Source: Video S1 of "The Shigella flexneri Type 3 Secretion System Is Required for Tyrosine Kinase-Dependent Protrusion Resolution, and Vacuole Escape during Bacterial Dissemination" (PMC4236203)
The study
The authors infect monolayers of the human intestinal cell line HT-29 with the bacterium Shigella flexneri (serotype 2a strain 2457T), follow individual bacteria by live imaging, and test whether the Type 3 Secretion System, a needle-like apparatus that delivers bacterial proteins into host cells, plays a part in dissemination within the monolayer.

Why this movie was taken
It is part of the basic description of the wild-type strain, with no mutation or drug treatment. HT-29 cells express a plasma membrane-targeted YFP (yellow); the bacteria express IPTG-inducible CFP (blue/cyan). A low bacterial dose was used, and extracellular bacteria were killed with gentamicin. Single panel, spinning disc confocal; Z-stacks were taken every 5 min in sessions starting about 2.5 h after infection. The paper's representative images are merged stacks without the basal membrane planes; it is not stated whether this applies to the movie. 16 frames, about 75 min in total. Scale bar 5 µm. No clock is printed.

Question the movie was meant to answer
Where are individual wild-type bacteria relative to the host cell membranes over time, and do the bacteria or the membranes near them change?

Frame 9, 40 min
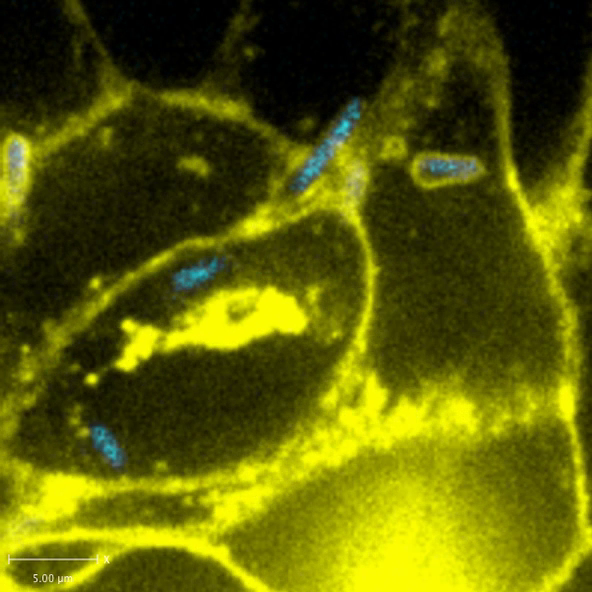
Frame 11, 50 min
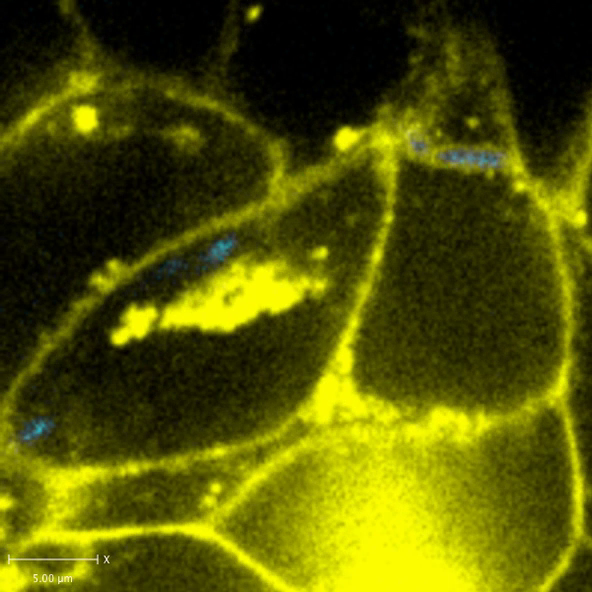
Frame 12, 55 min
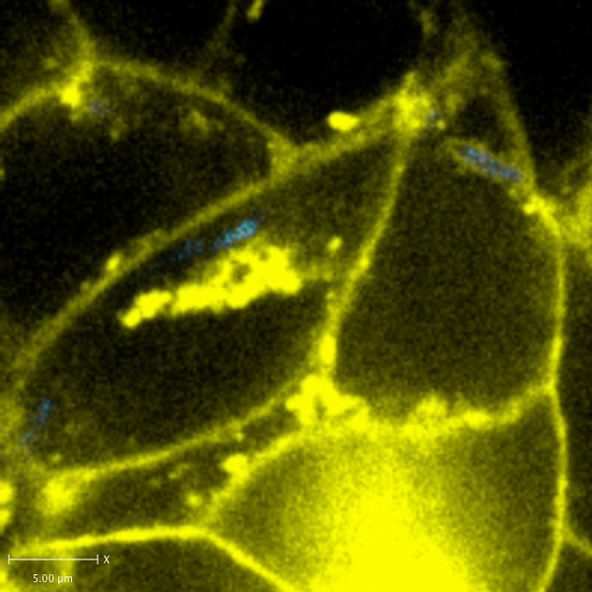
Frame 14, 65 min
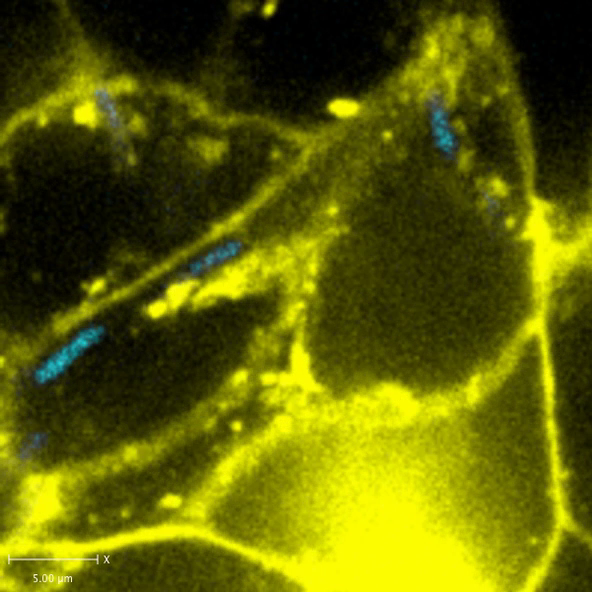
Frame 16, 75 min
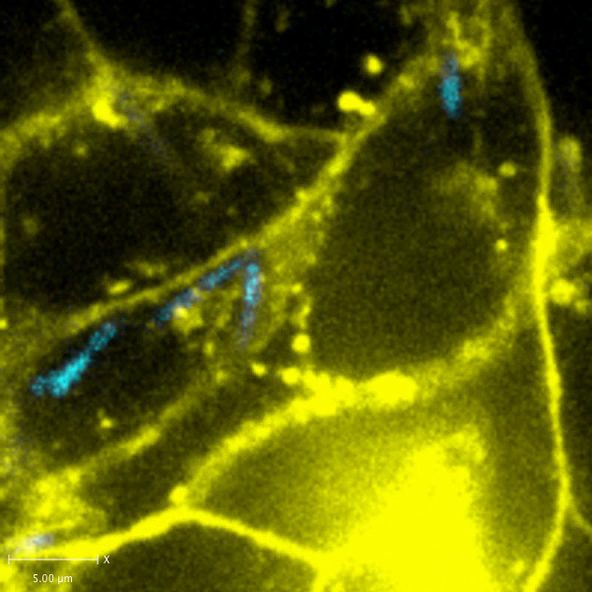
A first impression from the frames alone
Vacuole outline gives way to YFP puncta, and YFP-rich material stays nearby for 10 min. Seen: a YFP outline follows the rod at 60 min, separate puncta occupy that place at 65 min, a string of puncta remains at 70 min, and a diffuse YFP patch with a bright dot lies in that region at 75 min. Inference: the vacuole ruptured within about 5 min and its fragments persisted and perhaps gathered rather than being lost at once. Established: ruptured bacterial vacuoles can recruit galectins and autophagy adaptors, but neither is labelled here. The late patch could instead be ordinary endosomes or Golgi entering focus.

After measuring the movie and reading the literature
Vacuole outline gives way to membrane dots
In one event, the membrane shell around a spreading Shigella is replaced within 5 to 10 minutes by bright membrane dots, but similar dots and patches were in that cell beforehand, and it is unclear whether the free bacterium seen next is the one that was inside the shell.

Shigella enters a neighbouring cell wrapped in plasma membrane from both cells and must break this vacuole to reach the cytosol (established). In Video S1 a rod inside a continuous YFP outline at 60 min is followed, at the same place, by bright dots. This is one event, and the tests that would settle it (galectin for rupture, donor-only YFP for origin, the full z-stack) cannot be run here.

The observation is partly confirmed. At 60 min the shell is complete and about twice the cytosol level. At 65 min no bright outline is visible, though one profile keeps two weak shoulders; by 70 min none remains. The old footprint holds 2, 4 and 2 spots in the last three frames and shifted footprints none, but it already held 0 to 2 in the five frames before. Whole-frame YFP also brightens by about 15% between 60 and 65 min, so a focus change may contribute.

The interpretation holds in part. The 65-70 min dots lie along the former outline, which fits collapsed vacuole membrane. Yet bright bodies touched the vacuole at 60 min and a ring vesicle sat there at 45 min. The late patch is weaker evidence: a fainter patch lies about 1 µm away at 0-5 min, and a patch with dots at 25 min, before any free vacuole existed. Bright area rises again at 75 min. An organelle returning to focus explains that better than gathering fragments.

A further problem went unnoticed. At 65 min genuine CFP remains where the vacuole was. A second bacterium, partly out of focus, had been near the junction from 30 to 60 min, 0.87 µm from where the 'free' rod appears; the vacuole rod was 4.06 µm away. The free rod may be that second bacterium. The authors, with full stacks, label it as the tracked one, and motile bacteria can cover 4 µm in 5 min, so I leave this near even.

No other movie repeats persistent dots (0 of 4). Of two mutant outline losses in S4, one fades smoothly and one leaves a single dot for one frame.

The paper reports escape, and its Fig 4A panel shows dots without comment. Remnants are known for Shigella entry vacuoles and Listeria spreading, where they gather LC3; two-colour imaging already stages Shigella spreading-vacuole disruption. What is left as new is possible local persistence of fragments, in one ambiguous case.

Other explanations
A. Endosomes or vesicles of the recipient cell account for all the dots (about 35%). For: vesicle at 45 min, bodies at 60 min, puncta at 25 min. Against: linear array along the old outline.
B. Vacuole tilted or moved out of focus at 65 min and not yet ruptured (about 30%, overlapping A). For: residual CFP, weak two-shoulder profile, coverage 0.92, frame-wide brightness change, bodies clipped in z. Against: dots without matching outline; no CFP there at 70 min.
C. Identity swap: the free rod at 65 min is the second bacterium (about 45%; independent of A and B). For: nearest-neighbour pairing 0.87 and 0.74 µm against 4.06 and 5.43 µm crossed; earlier steps 0.8-2.2 µm per frame. Against: the authors, with full stacks, label this rod as the tracked one; motility can cover 4 µm in 5 min; residual CFP could be motion during the stack or another rod.
D. Sideways drift, duplicate frames, or bleed-through causing the residual CFP: rejected. A focus change is not rejected.

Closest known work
Nearest: PMC12421892 (opened in passages): Listeria spread followed with donor and recipient plasma-membrane markers; vacuole membranes are disrupted within minutes, and membrane remnants in foci co-localise with LC3. Same marker logic and vacuole type; different bacterium. 
PMC10844605 (opened in passages): Shigella entry-vacuole remnants traced by galectin-3 and moved along microtubules; 19% fragment within 5-15 min. Same organism; entry vacuole, different marker.
PMC12421969 (opened in passages): Shigella double-membrane vacuole disruption at 5-min intervals in two-colour HeLa, staged rupture or dissolution. Same step; no fragment persistence in the passages seen.
PMC4783576 (review, passages): LC3 around secreting Shigella in spreading vacuoles. Its primary paper PMC4447254 could not be opened.
PMC8903249, PMC12165337 (passages): same system; no remnants in the passages seen.
Left as new: only possible local persistence of Shigella spreading-vacuole fragments for 5-10 min, in one event.

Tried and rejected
Sideways drift, duplicate frames and bleed-through. Shell-coverage score as proof either way at 65 min: dots inflate it, so it neither proves nor excludes a residual shell. Window-mean YFP over time as a test of the late patch: confounded by the passing vacuole, so the patch comparison rests on images. S3 and S4 as repeats: no match.

